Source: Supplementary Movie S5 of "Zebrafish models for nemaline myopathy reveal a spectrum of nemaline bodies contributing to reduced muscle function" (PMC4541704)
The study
Nemaline myopathy is a muscle-weakness disease defined by rod-like (nemaline) bodies in muscle. The authors make zebrafish overexpressing tagged human skeletal muscle actin (ACTA1), normal or mutant, and fish with reduced actin or nebulin, then film living muscle and test its function.

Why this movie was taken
It belongs to the reduced-actin model. Fish of the low-expressing Tg(ACTA1wildtype-eGFP) line were injected with a morpholino against actc1b, the main α-actin gene expressed in the early skeletal muscle. Green is eGFP fused to normal human ACTA1, so it reports the tagged actin in muscle. Single panel, lateral view, anterior left; each frame is a maximum projection of a confocal series. Muscle segments are separated by boundaries called myosepta. The printed clock runs from 31.0 to 48.5 hours post-fertilization (hpf) over 36 frames, about 30 min per frame, although the caption says 10 min. No scale is given. An uninjected control is a separate movie.

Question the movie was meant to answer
When actin is reduced, does the distribution of tagged actin in the muscle change over time, and if so where and how?

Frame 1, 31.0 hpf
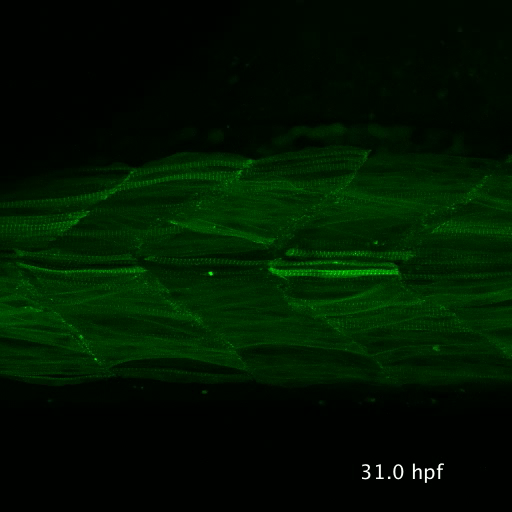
These are the trunk muscle segments of a zebrafish embryo, stacked as chevrons, with elongated fibres running from one myoseptum to the next. Inside each fibre, actin thin filaments are anchored at Z-discs and slide past myosin to shorten the sarcomeres, and the fibre ends attach to the myosepta, which carry that force along the body. The morpholino reduces actc1b, the main early source of α-actin, while the fibres are still building myofibrils. The low-level ACTA1-eGFP then shows where tagged actin goes: into sarcomeres, free in the cytoplasm, or into abnormal deposits.

At 31 hpf, sarcomeres have assembled in many fibres despite the knockdown, since tagged actin forms regular cross-bands, clearest in the lengthwise fibres near the dorsal edge and the midline. These are probably superficial slow fibres. Many oblique, probably deeper fast fibres carry a more diffuse signal with weak banding, suggesting less ordered or less labelled myofibrils, though the projection overlays depths and could blur striations. A few midline fibres are much brighter, so reporter level varies between cells.

Small puncta of tagged actin already line several myosepta, at the fibre ends. They could be normal attachment-site actin or early aggregates; one frame without the control cannot separate these. One larger compact spot lies inside a posterior ventral segment, away from any myoseptum; the projection cannot show whether a fibre contains it.

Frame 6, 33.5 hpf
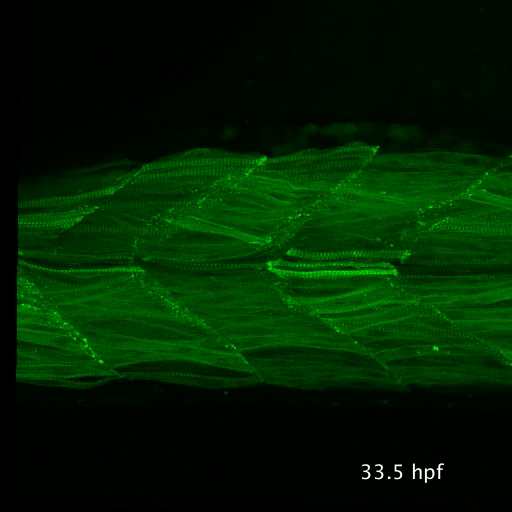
The fibres are accumulating tagged actin, and its distribution is shifting toward their ends. From 31 to 33.5 hpf the ACTA1-eGFP signal rises gradually across the segments, including the dim, probably fast fibres, as expected if the transgene keeps making protein. The puncta along the myosepta also become brighter and more numerous, in both dorsal and ventral halves and in several segments. They stay within a narrow band at the fibre ends, while fibre interiors gain mainly diffuse or streaky signal. A general rise in brightness could reveal faint spots, but the local build-up makes that alone less likely.

In other muscles, fibre ends are where new sarcomeres are added and tension is transmitted. With endogenous actin low, assembly there may stall and leave actin in small clumps. That is a guess, and normal attachment-site growth remains possible without the control.

Cross-bands persist in the slow-like fibres, and fibres still span their segments, so the puncta are not accompanied by visible sarcomere loss or detachment.

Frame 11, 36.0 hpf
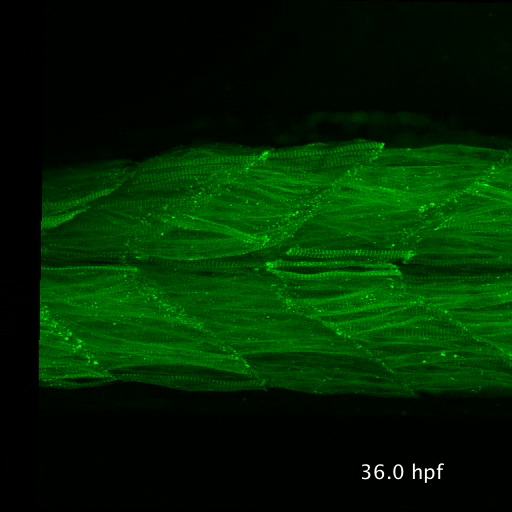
The fibres now hold punctate tagged actin along their length as well as at their ends. Through 34.5 hpf most spots hug the myosepta; from about 35 hpf small ACTA1-eGFP puncta also stand out within fibre interiors, in dorsal and ventral segments. From 34.5 to 36 hpf the area of bright spots at least doubles in some interiors but changes little at most myosepta, where deposits persist, in places as a broader, looser band. By 36 hpf a faint short streak has also appeared in ventral-edge muscle, lying obliquely across the fibre axis. Interior spots are harder to explain as normal attachment-site actin, and fibres of the separate uninjected control lack a comparable increase, so aggregation gains support.

Diffuse and streaky signal also rises slightly, probably because the transgene keeps supplying actin. With actc1b reduced, some of it may fail to enter thin filaments and clump locally, or clumps may move inward from the ends; half-hour steps cannot separate these.

Cross-bands persist in the slow-like fibres, so sarcomeres coexist with puncta. The brightest midline fibre, which peaked near 33 hpf, dims by about a fifth while its neighbours hold or brighten, yet stays attached at both ends. Bright midline fibres also fade in the control, so this is probably turnover or bleaching rather than an effect of the knockdown.

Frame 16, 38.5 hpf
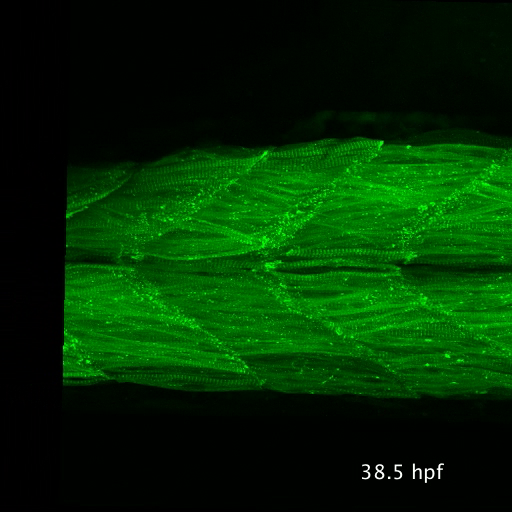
The fast-like fibres are placing more of their tagged actin in deposits, both at their ends and along their length. ACTA1-eGFP puncta multiply gradually from 36 hpf, then stand out more strongly from about 37.5 hpf. By 38.5 hpf they crowd the myosepta in a broad, coarse band, most obviously in the dorsal halves. Part of that width may come from sloping myosepta projected through depth as deeper fibres brighten.

Interior puncta now appear across most segments, with no visible front advancing from the ends. This favours local clumping over inward spread, though movement between half-hour frames could be missed. Not all interior deposits are round: the oblique streak in ventral-edge muscle sharpens and lengthens in place by 38.5 hpf, about 30° to the fibre axis. It is therefore unlikely to be actin simply squeezed between parallel myofibrils, and may be a growing elongated aggregate. Probably, continuing transgene expression supplies actin that these fibres cannot fully incorporate or clear.

Cross-banded slow-like fibres show few interior puncta. The brightest midline fibre keeps dimming, while the deposit where it meets a neighbouring fibre at its anterior end brightens slightly, so that end gains tagged actin as the fibre body loses it. Fibres still span their segments without visible detachment.

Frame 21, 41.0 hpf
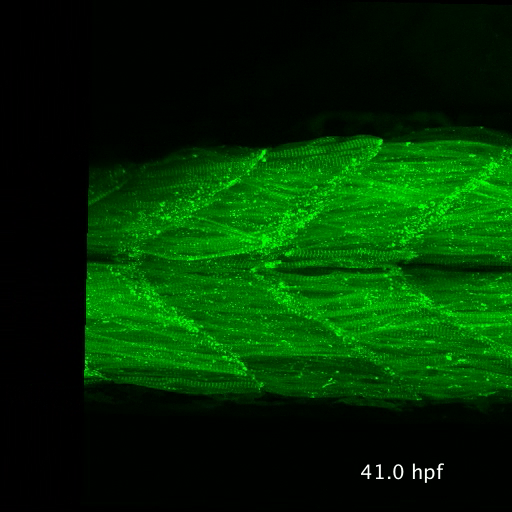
The fibres keep concentrating tagged actin at their ends, in the ventral and dorsal muscle alike. From 38.5 to 41 hpf the ACTA1-eGFP deposits along the anterior ventral myoseptum fill in steadily, becoming a nearly continuous, coarse band by about 40.5 hpf. Dorsal myosepta become more densely packed at a similar rate and stay ahead: bright-spot area grows by roughly a third to a half or more in both halves. Small interior puncta increase by about as much in several segments, and the ventral-edge streak thickens into a small forked clump. Diffuse signal in the fibres rises by only about 5–20%, so general brightening is a poor explanation.

Deposits apparently form faster than fibres clear them. The ends may accumulate most because actin is delivered there for sarcomere addition but, with Actc1b low, is not built into ordered filaments; that remains a guess. The band's persistence suggests stable material, though individual puncta cannot be followed reliably across half-hour steps.

Cross-bands remain in dorsal-edge and midline slow-like fibres, and fibres still reach their myosepta, so deposits grow without visible collapse of existing sarcomeres. Force output is not measured here.

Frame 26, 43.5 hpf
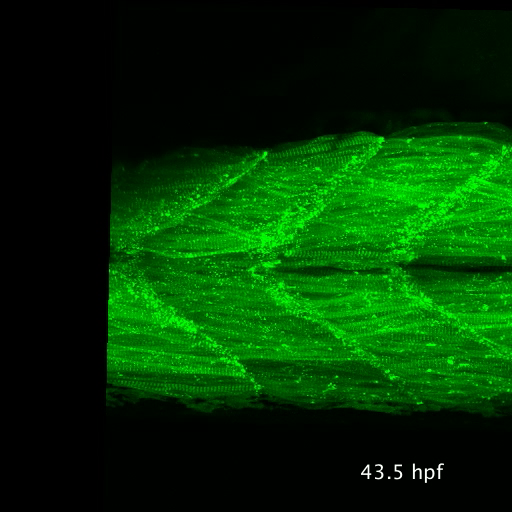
The fibres keep adding tagged actin to their end deposits, and the ventral myosepta now gain faster than the dorsal ones. From 41 to 43.5 hpf bright-spot area rises by about 20–30% along the ventral bands but by at most about 20% along the dorsal ones. This is gradual, with no burst: the next ventral myoseptum back fills in toward a continuous band, and the anterior one thickens into a coarse, partly merged strip. The more posterior dorsal bands also become denser, so individual puncta are harder to separate. New deposits probably form beside old ones or fuse with them; half-hour projections cannot tell which.

Small interior puncta remain widespread and increase modestly, still without a front spreading from the ends. The ends therefore remain the main site of accumulation. A small group of puncta now also overlies a midline slow-like fibre, either within it or in fast fibres beneath.

Cross-bands persist in slow-like fibres and look somewhat clearer in parts of the anterior ventral muscle. Some tagged actin thus probably still enters sarcomeres while another fraction collects in deposits, arguing against a complete block in assembly. Fibres still reach their myosepta, with no visible detachment.

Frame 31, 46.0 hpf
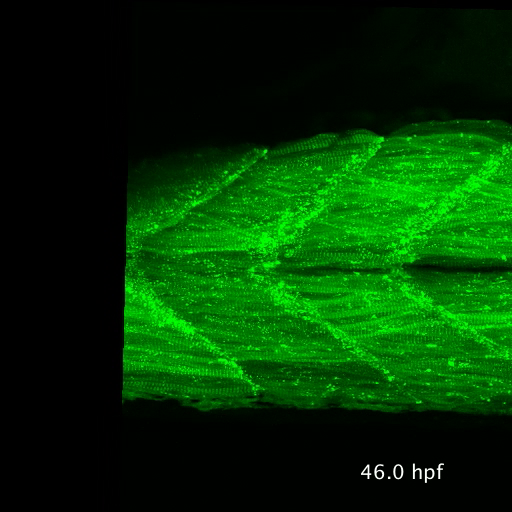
The fibres are still adding tagged actin to their end deposits, but more slowly, and the overall pattern is now settled. From 43.5 to 46 hpf the ACTA1-eGFP band along the anterior ventral myoseptum becomes smoother and more continuous, with fewer gaps between puncta, while the other bands thicken only slightly. Puncta may be growing until they touch or truly fusing; overlap in the projection could look the same.

Interior puncta remain scattered through most segments with little net gain. Either few new ones form or formation is nearly balanced by loss, whereas the ends still retain actin. A shrinking supply of tagged actin could also slow the build-up, and bleaching could hide some of it.

Cross-bands are now easy to see in much of the anterior ventral muscle as well as in the dorsal-edge fibres. Sarcomeres there are thus maintained, and perhaps still maturing, beside heavily loaded fibre ends. The fibres still span their segments, so the deposits have not visibly broken their attachments.

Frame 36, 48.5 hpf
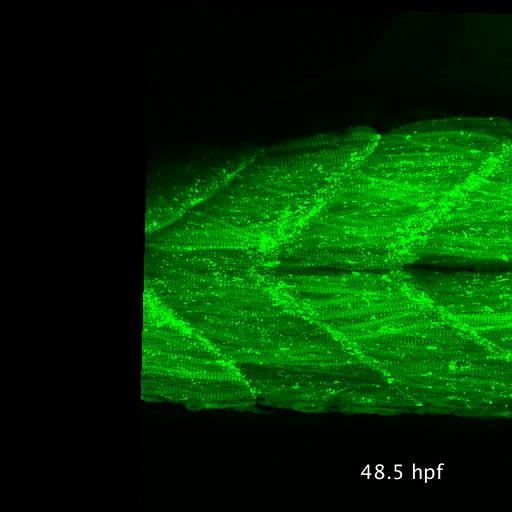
The fibres have largely reached a steady distribution: from 46 to 48.5 hpf their end deposits persist, with only slight filling along the ventral myosepta and no clear net gain in interior puncta. Several larger interior clumps of ACTA1-eGFP, including a compact ventral one, keep their place relative to neighbouring fibres, so they are probably anchored rather than travelling, at least over these hours. They are not rigid, however: the beaded clump in ventral-edge muscle becomes a thin oblique line with spots, and a nearby spot extends a short curved tail by about 47.5 hpf. Deposited actin thus seems to be remodelled in place, unless tilting or overlap alters its outline. The fading at the anterior dorsal edge is more likely a shift in position or focus than clearance.

Cross-bands remain clear in ventral fibres and fainter in the fading dorsal-edge ones. The fibres still span their segments, so sarcomeres coexist with the deposits.

Over the whole movie, tagged actin builds up mainly at the myosepta, then also along the fibres, and stays there. In the separate uninjected control, filmed over nearly the same hours, myosepta keep only thin, sparse signal and interiors gain no comparable puncta, so this is not simply normal development. It fits aggregation when endogenous actin is low, probably through impaired incorporation into filaments, but this signal alone cannot identify the deposits as nemaline bodies.

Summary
Trunk muscle fibres span from one myoseptum to the next and assemble actin into sarcomeres whose force passes through the fibre ends. With actc1b targeted by morpholino, ACTA1-eGFP reports where the tagged fraction of actin goes. At 31 hpf some of it already forms cross-bands, while faint puncta line several myosepta and one compact spot lies within a ventral segment. The end puncta brighten by 33.5 hpf, and from about 35 hpf small puncta also stand out inside fibres. Between 37.5 and 41 hpf dorsal and ventral myosepta both gain coarse bands, the dorsal ones leading; the ventral ones partly catch up from 41 hpf. Build-up then slows, and the pattern is largely settled by 46–48.5 hpf, although near-saturated signal in the brightest dorsal band could hide late gains.

Cross-bands persist and become easier to see ventrally, and fibres visibly still span their segments. Deposits therefore grow beside sarcomeres. Probably, ongoing transgene expression supplies actin that is only partly incorporated or cleared. Neither turnover nor force was measured.

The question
Yes, the distribution changes. Tagged actin goes from mostly cross-banded and diffuse, with sparse end puncta (31.0 hpf), to deposits at the myosepta and along fibres (36.0 hpf), then dense, persistent myoseptal bands (41.0–48.5 hpf). The ends remain the main site throughout. Diffuse signal also rises, mostly early, but the later local build-up exceeds it.

The uninjected control movie, over nearly the same hours, shows only thin, sparse myoseptal signal and no comparable rise in interior puncta. This ties the deposits to the morpholino injection, in one fish each. In other work, actc1b morpholinos lower α-actin and give α-actinin aggregates at myosepta and through fibres, but not the severe form in actc1b mutants, which argues against off-target effects (PMC5821405). Reduced actin is thus the likely cause. How it acts is only partly answered: the movie fits impaired incorporation, yet half-hour projections cannot separate local formation, movement and fusion, and eGFP alone cannot identify nemaline bodies.

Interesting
First, cross-banded, slow-like fibres show few interior puncta until about 41 hpf, while neighbouring fast-like fibres show many; later, puncta also overlie a midline slow-like fibre. Slow fibres may rely less on actc1b, or only lag. Confidence is low, because depths overlap. Slow- and fast-myosin labelling, with puncta counted per fibre in single optical sections, would test this.

Second, the brightest midline fibre peaks near 33 hpf and then fades, while the deposit at its anterior end keeps brightening to about 41 hpf. A bright midline fibre in the control fades too, ends included, so the fading is not specific to the knockdown but the growing end deposit may be. By 41 hpf that deposit lies at the end of the adjoining fibre, so the two signals may belong to different cells. Deposited actin may exchange more slowly than sarcomeric actin, but that is a guess. FRAP of both pools in one fibre would test it.

Third, some interior deposits are elongated. A ventral-edge streak appears by 36 hpf, grows in place at about 30° to the fibre axis, forks by 41 hpf and becomes a thin line with spots by 48.5 hpf. Its angle argues against actin merely squeezed between myofibrils, so it may be a filamentous or rod-like aggregate. Confidence is low to moderate: the projection cannot prove it is inside a fibre, and the control also shows a faint, thinner ventral line. Phalloidin and α-actinin staining, followed by electron microscopy, would distinguish filaments, rods and amorphous clumps.

